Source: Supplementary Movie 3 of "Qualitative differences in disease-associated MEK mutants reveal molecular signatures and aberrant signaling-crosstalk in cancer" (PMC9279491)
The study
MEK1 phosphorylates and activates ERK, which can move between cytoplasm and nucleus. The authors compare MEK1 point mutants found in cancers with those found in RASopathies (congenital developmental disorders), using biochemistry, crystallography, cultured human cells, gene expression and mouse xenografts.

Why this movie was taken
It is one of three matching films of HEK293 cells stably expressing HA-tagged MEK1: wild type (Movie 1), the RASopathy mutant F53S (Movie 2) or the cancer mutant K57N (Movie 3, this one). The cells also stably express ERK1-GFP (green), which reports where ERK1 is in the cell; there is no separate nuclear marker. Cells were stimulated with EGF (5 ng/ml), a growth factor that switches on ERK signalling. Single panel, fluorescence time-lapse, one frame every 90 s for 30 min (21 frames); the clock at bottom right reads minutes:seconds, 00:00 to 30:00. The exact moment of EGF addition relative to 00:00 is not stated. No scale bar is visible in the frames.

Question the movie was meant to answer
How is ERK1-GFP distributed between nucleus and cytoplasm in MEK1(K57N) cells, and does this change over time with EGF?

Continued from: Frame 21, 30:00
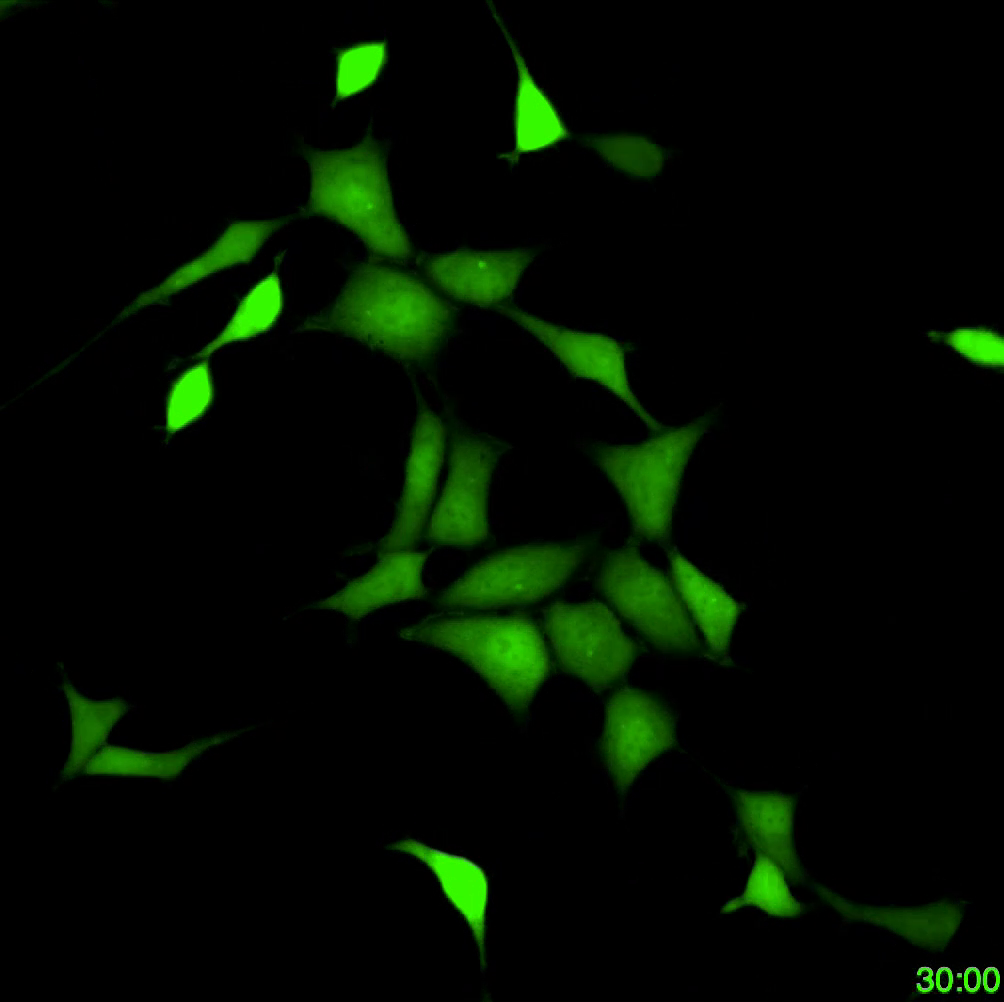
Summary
In the usual ERK pathway, EGF acts through RAS and RAF to make MEK1 phosphorylate ERK. Known from other work, resting MEK helps hold ERK in the cytoplasm, and phosphorylated ERK is released and can accumulate in the nucleus. In these MEK1(K57N) cells, ERK1 occupies both compartments from 00:00, with nuclei of the flatter cells about 1.3 times as bright as the adjacent cytoplasm. At 07:30 to 09:00 the ratio rises together in most of them to about 1.6 to 1.7, largely falls by 10:30 and is back at 1.3 by 13:30, staying near there to 30:00. One teardrop-shaped cell alone repeats the rise around 16:30. In the matching films, wild-type and F53S nuclei start dark and fill in the same window; wild-type nuclei empty partly again within minutes. The K57N pulse is therefore probably real ERK1 traffic, though a focus shift at the same moment makes its size uncertain. Meanwhile cells retract and re-extend processes; several bright cells become compact, without a shared timetable.

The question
Largely answered. In readable cells, ERK1-GFP is both nuclear and cytoplasmic, without nuclear exclusion, from the first frame to the last (00:00, 18:00, 22:30, 30:00). This differs from the wild-type and F53S films, where measured nuclei are all darker than their cytoplasm at 00:00. EGF adds no lasting redistribution, only a brief rise at 07:30 and 09:00. The persistent nuclear pool fits K57N having already weakened cytoplasmic retention, and EGF given well before 00:00 is unlikely. Reporter excess over MEK1 and cell thickness could still contribute. Saturated cells are unreadable. A nuclear marker, the EGF addition time and matched expression levels are needed to assign the resting pattern to K57N.

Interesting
First, the nuclear episode near 09:00 may be a short ERK1 pulse, ended by phosphatases and feedback, on top of an already loaded nucleus. Its timing resembles wild type, whereas F53S nuclei stay filled longer. I have moderate confidence that it is real and low confidence in its size, because puncta and margins blurred at the same time. Z-stacks with a nuclear marker and an ERK activity reporter, with and without a MEK inhibitor, would test it.

Second, many cells lose processes and become more compact: the uppermost bright cell is drawn out at 00:00, rounded by 18:00 and lozenge-shaped at 30:00. I am confident in the shape change, but not that K57N or EGF causes it; illumination stress could contribute. Compare unstimulated, wild-type and MEK-inhibited cells, with an actin or adhesion marker.

Third, small bright ERK1-GFP puncta persist in several cells, notably the one beside the two large upper cells. They could be ERK1 on endosomes, where receptor signalling continues, or merely reporter aggregates or autofluorescence. Their presence is clear, their identity unknown. Endosome and lysosome markers, labelled EGF and a GFP-only control would distinguish these.

